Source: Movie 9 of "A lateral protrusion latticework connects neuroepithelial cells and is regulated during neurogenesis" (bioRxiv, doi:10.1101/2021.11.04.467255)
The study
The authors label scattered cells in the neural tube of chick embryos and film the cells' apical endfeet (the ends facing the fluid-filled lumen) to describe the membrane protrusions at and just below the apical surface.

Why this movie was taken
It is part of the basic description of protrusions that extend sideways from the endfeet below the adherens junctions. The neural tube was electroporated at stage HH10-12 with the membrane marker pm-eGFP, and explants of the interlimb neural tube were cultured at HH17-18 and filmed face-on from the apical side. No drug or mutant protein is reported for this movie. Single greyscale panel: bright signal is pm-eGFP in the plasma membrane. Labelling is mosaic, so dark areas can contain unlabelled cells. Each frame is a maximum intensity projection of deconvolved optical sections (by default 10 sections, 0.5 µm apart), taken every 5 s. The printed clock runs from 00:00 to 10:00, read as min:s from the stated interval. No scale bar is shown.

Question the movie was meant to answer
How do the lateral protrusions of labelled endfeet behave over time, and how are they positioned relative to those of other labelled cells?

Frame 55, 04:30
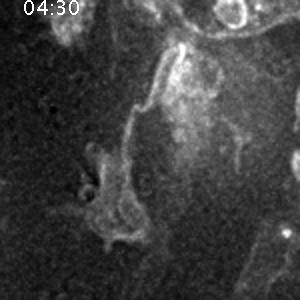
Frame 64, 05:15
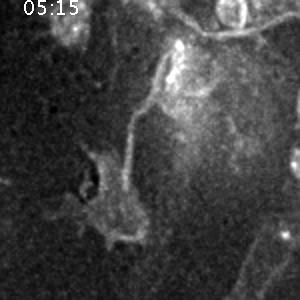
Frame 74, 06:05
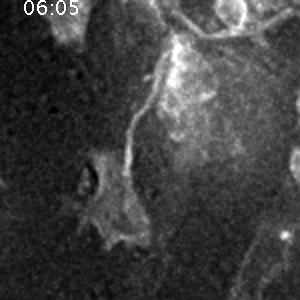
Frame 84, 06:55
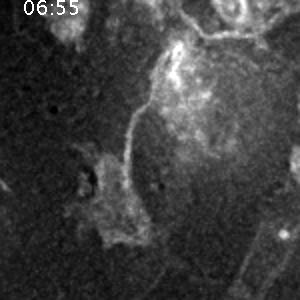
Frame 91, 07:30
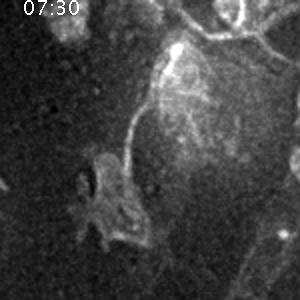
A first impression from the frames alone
One endfoot's process appears to slide over the other endfoot, retreat and re-advance without losing the link. Seen: the bright stretch runs down the shared path and becomes a rod with an abrupt end inside the lower endfoot's outline by 05:10-05:25. It draws back by about 06:30, reaches in again at 06:55-07:05 and is gone from the outline by about 08:00, while the strand stays traceable. Inference: adhesion may be distributed along overlapping membranes, letting the contact length vary, instead of sitting in one fixed tip junction. The background describes lateral protrusions but not reversible overlap with another endfoot. Both cells carry the same marker and depth is flattened, so membrane redistribution or a depth change could mimic sliding.

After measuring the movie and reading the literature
Cell process slides back and forth along neighbour
In one filmed pair of cells in living chick neural tube, a bright process running along the side of another cell's end drew back part-way, advanced again within about 20 seconds and withdrew once more, while the visible link between the two cells stayed unbroken until about two minutes later.

Neuroepithelial endfeet extend processes below their adherens junctions that touch those of cells further away. The question was whether one such process, having reached another labelled endfoot, slides along it and back without parting. Which cell owns the process, and at what depth, cannot be tested in this one-colour projection, and adhesion was not labelled.

The motion itself is clear, in one pair and for one full cycle. A bright rod continuous with the upper strand reaches along the lower endfoot by about 05:10. Its end lies at y 189 (frame 62), 165 (frame 80), 190 (frame 84) and 169 (frame 94), while the lower endfoot's border stays at 150-154. The middle of the endfoot and its opposite edge do not show this zigzag. Single frames show a tapered end moving about 25 pixels in 20 s. The link is above background in 42 of 42 frames of the episode, then thins and is parted at 10:00. Drift, repeated frames, bleaching and general focus do not explain it. The rod runs along the endfoot's margin, not its middle, and at 08:00 it is fading but still slightly past the border.

The plain reading is that the upper cell's protrusion extends, partly retracts and re-extends alongside the lower endfoot, and the pair stays joined because the retreats are shorter than the overlap. Brightening of the lower cell's own margin, a local tilt, or a front of membrane moving along a fixed process remain possible. Two measurements give them room: rod brightness does not settle depth, and the strand is brightest when the end is drawn back. An adhesion zone spread along the overlap is compatible but untested.

The same tip cycle was found in none of three other movies examined. Two-colour Movie 12, where ownership is known, does show overlap rising, falling and rising again under all six threshold pairs, but the second rise comes mostly from the other cell's edge moving in. Movies 8 and 11, sampled, showed links re-forming or tip contact.

The authors already report that these protrusions meet, extend along each other and retract without apparent fusion, and fly cytonemes overlap or repeatedly join and part. What remains is one measured example of overlap changing back and forth within an unbroken contact: a further case of a described behaviour. Two-colour 3D films with tagged N-cadherin would show whether the adhesive zone changes with it.

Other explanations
1. Lower endfoot's own margin brightening and fading (about 12%). For: rod lies on that margin; same marker. Against: travelling sharp end continuous with the upper strand; opposite margin has no such motion.
2. Local tilt of the process in and out of the ~5 um stack (about 6%). For: flattened depth. Against: progressive movement of the end, continuous strand, no co-varying blur elsewhere. Not excluded.
3. A front of membrane or marker moving along a fixed process (about 7% as sole cause). For: strand at y 152-162 peaks (180-191) when the end is drawn back, f72-80, as bunching would give. Against: at f80-83 the end has its own tapered shape and bends off the margin.
4. Whole-field drift, focus change, bleaching or repeated frames: not supported.

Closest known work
NEAREST: PMC8995095 (opened in passages; published form of the source). Same tissue, protrusions overlap, extend along each other, retract, do not fuse. Left as new: overlap length followed through retreat and return within one unbroken contact, in one pair.
PMC9203819 (opened in passages): fly FGF-source and ASP cytonemes contact tips, bases or shafts while extending and retracting, with repeated contact association and dissociation. Differs: whole contact cycles, other tissue.
PMC5565369 (opened in passages): Hedgehog cytonemes overlap with contact sites along their length; close to the distributed-contact idea, but sliding not shown in passages read.
PMC3788765 (opened in passages): dendritic filopodia contacts with nectin/cadherin/ZO-1; no sliding in passages read.
PMC11789279 (opened in passages): mouse spinal-cord progenitor protrusions extend and retract; overlap not measured in passages read.

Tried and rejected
Kymograph in wrong (contact-sheet) coordinates, discarded. Brightness threshold alone is not specific: it finds a "tip" in 51 frames at the opposite edge, so the step fit with sham columns was used. First continuity test failed in all frames, including those with an obvious link, because its fixed end points missed the strand; it was replaced by a free widest-path test that separates joined from unjoined frames. Single-frame Movie 12 overlap was noisy and was redone with 3-frame means and six threshold pairs, which also showed that the green edge, not the magenta tip, does most of the second approach. Brightness addition could not settle depth. Searches for limb-bud SHH filopodia did not return the paper sought; not used.

